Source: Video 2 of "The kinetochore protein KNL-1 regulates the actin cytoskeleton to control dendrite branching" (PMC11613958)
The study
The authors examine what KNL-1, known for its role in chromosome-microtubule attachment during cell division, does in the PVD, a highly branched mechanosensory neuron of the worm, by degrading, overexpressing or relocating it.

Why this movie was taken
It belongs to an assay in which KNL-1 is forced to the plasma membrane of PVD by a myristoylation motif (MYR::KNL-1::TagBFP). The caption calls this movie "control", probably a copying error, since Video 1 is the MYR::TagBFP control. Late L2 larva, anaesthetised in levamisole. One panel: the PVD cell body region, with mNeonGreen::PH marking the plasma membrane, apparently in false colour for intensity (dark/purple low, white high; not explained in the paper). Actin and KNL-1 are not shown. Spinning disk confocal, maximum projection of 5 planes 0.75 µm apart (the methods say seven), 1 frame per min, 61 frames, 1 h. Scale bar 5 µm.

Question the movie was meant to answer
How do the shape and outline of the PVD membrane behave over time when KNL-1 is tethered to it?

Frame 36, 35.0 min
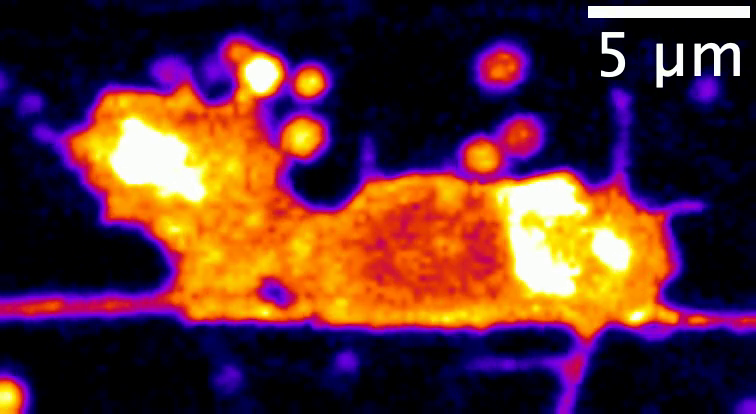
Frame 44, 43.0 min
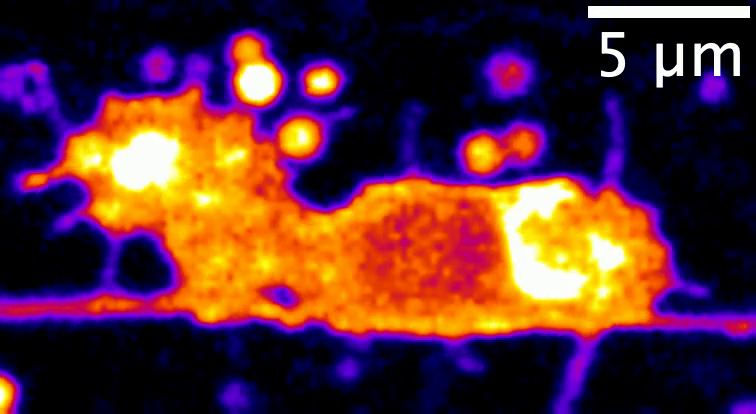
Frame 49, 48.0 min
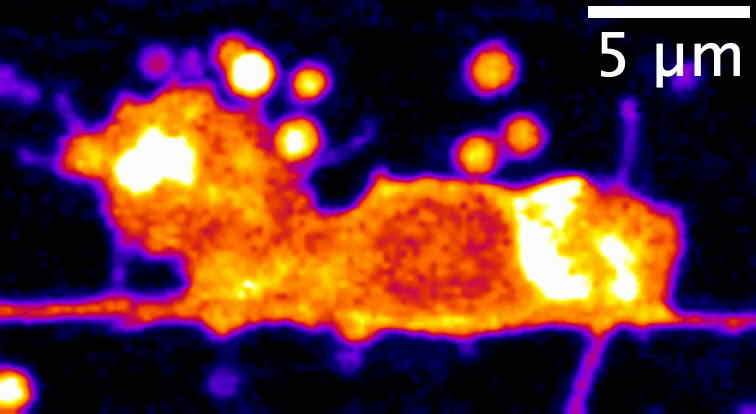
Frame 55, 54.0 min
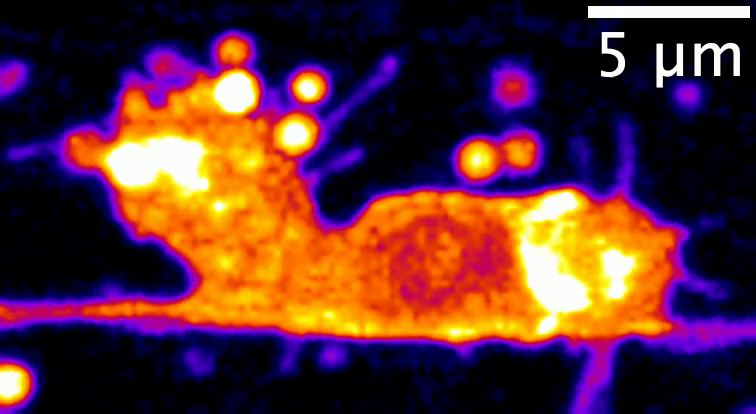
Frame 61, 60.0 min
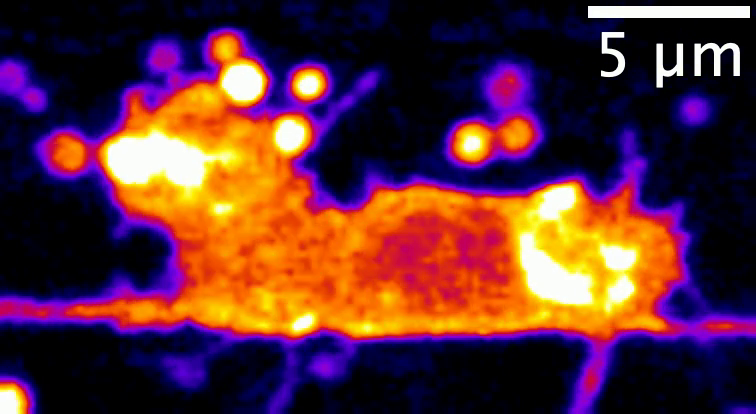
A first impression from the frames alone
A filopodium site turns into a necked knob whose neck narrows, widens and narrows again. The frames show one patch of far-lobe surface carrying a thin side process (0-24 min), then a forked stub and thread, a cone, a bright finger (43 min), and from 48 min a round knob. The neck is narrow at 51 min, broad at 56-58 min and narrowest at 60 min. A fine thread grows from the knob tip at 48 and 54-56 min. A simple pressure bleb usually swells and retracts within a minute or two (general cell biology), so more than 10 min of persistence, reversible necking and a filopodium on its tip fit poorly. Inference: an actin-supported bud, or a swollen filopodium base that tries to constrict and fails. The knob keeps cell-like PH brightness and does not brighten like the round bodies, so it is probably PVD membrane.

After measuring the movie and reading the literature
Lingering round knob on a neuron's abnormal lobe
In one worm sensory neuron, the tip of one abnormal lobe replaced a thin finger with a small round knob that stayed for at least 12 minutes, looked pinched, then broadly joined, then pinched again, and carried a new thin finger for about three minutes in between.

This is one knob, on one of two lobes, in one cell. No actin, myosin or KNL-1 signal, z-stack or second MYR::KNL-1 movie is available, so cause and mechanism are untested.

What is seen: KNL-1 has been forced to the membrane of this PVD neuron, which carries lobes of the kind the paper calls actin clusters. At the tip of the left lobe a thin process stands until frame 24, followed by a fork, a cone and at 43 min a bright finger. From 48 min there is a rounded outgrowth in 13 of 13 frames, and in none of the 48 before, about 1.3 µm wide when round. A neck dip appears at 51-53 min, is gone at 54-56 min while a thread stands on the far pole, and is deepest at 60 min. Drift and repeated frames do not explain it.

What speaks against a simple reading: at a low threshold the first change in neck width is about one original pixel. Two separate bodies touching in the same movie give apparent necks just as narrow and deep. Nobody can tell from this file whether the knob is still joined at the end. The necked sphere fills 5 of 13 frames, so long persistence does not rule out blebs. The neck is weaker when the knob reaches further from the bright mass, even frame to frame (rho -0.80), but the link with tip position relative to the cell body mostly disappears in that test (0.31-0.34). Pushing out and drawing back is suggested, not shown; a ring that constricts and fails has no support.

What I infer: probably PVD membrane, because it is born from the finger and cone, does not brighten steadily like the round bodies, and bears a thread. A swollen filopodium base is favoured (65%) over a bleb (17%), superposition (10%) or an exopher-like bud (8%).

The control shows no emerging knob in 32 of 61 frames viewed, but it has no lobe and so does not test this.

The paper reports dynamic filopodia on these clusters; Fig. 7 D appears to use this cell but boxes the opposite lobe. The nearest known result is the actin-rich swellings that precede filopodia in wild-type PVD; blebs on filopodium bases and tethered exophers are further precedents. What is left as new is the round, long-standing, apparently necked form, seen once. The Methods describe 2 h recordings and the listed strain carries Lifeact, so the authors may be able to test it.

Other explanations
1. Pressure bleb(s) along a filopodium base, about 17%. For: round, smooth; blebs from filopodium bases, decorated with filopodia, are published (PMC3782453); the distinctly necked sphere is present only in frames 52-54 and 60-61 (5 of 13), so 'over 10 min' applies to the outgrowth, not to one sphere. Against: outgrowth present in 13 of 13 frames; a filopodium on it implies actin. A bleb with a regrown cortex would look the same.
2. A separate round body or tilted lobe superimposed by projection, about 10%. For: nearby bodies are also 1.1-1.3 µm and abutting bodies give the same false neck; shallow stack; the thread could pass behind it. Against: gradual birth from a cone, no steady brightening. Tilt could account for part of the neck change under any reading.
3. Early bud of a released vesicle (exopher-like), about 8%. For: round, attached, narrowest in the last frame; exophers stay joined by a thin tube (PMC10023159). Against: broadly rejoined at frames 55-57; published cases are adult, stressed touch neurons, about 3 µm; 0 releases seen.
4. Drift, motion or repeated frames: under 1%.

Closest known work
NEAREST, opened: PMC8290545. In wild-type PVD, local widenings rich in F-actin appear 1-2 min before filopodia sprout from them, also at dendrite tips; they need the WAVE complex. Same: neuron, widening then filopodium, minutes. Left as new: a near-spherical 1.3 µm knob at a former finger site on a KNL-1-induced lobe, lasting at least 12 min, with an apparent neck that weakens and returns, in one case.
PMC3782453, opened: in infected macrophages blebs expand from filopodium bases, are actin-lined and carry filopodia. Differs: cultured invading cells, size followed for 3 min.
PMC10023159, opened: exophers bud from touch-neuron somas, stay joined by a thin tube, are eaten by skin. Differs: adult, stressed, larger, released.
PMC9524629, opened by keyword: CHDP-1 and actin in PVD dendrites; no soma knob in the passages read.
PMC8242199, not opened (search hit): mechanics of bulbous spine shapes.
PMC11613958: source paper, opened.

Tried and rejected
First neck finder: jumps to the lobe edge in some frames, so only frames where it locks on the knob are quoted. Constricting ring and full detachment at 60 min: both untestable, since touching bodies and simulated shapes with a 0.15 µm gap and no neck (dip 109-126, against 98 measured at frame 61) look alike. In-out motion as the cause of the neck change: tested on frame-to-frame changes; holds for length from the bright mass, mostly lost for tip position relative to the cell body. Knob detector as a control test: rejected as unspecific. Round-body identity: argued against by birth and brightness, not by size. One run failed for a missing module.

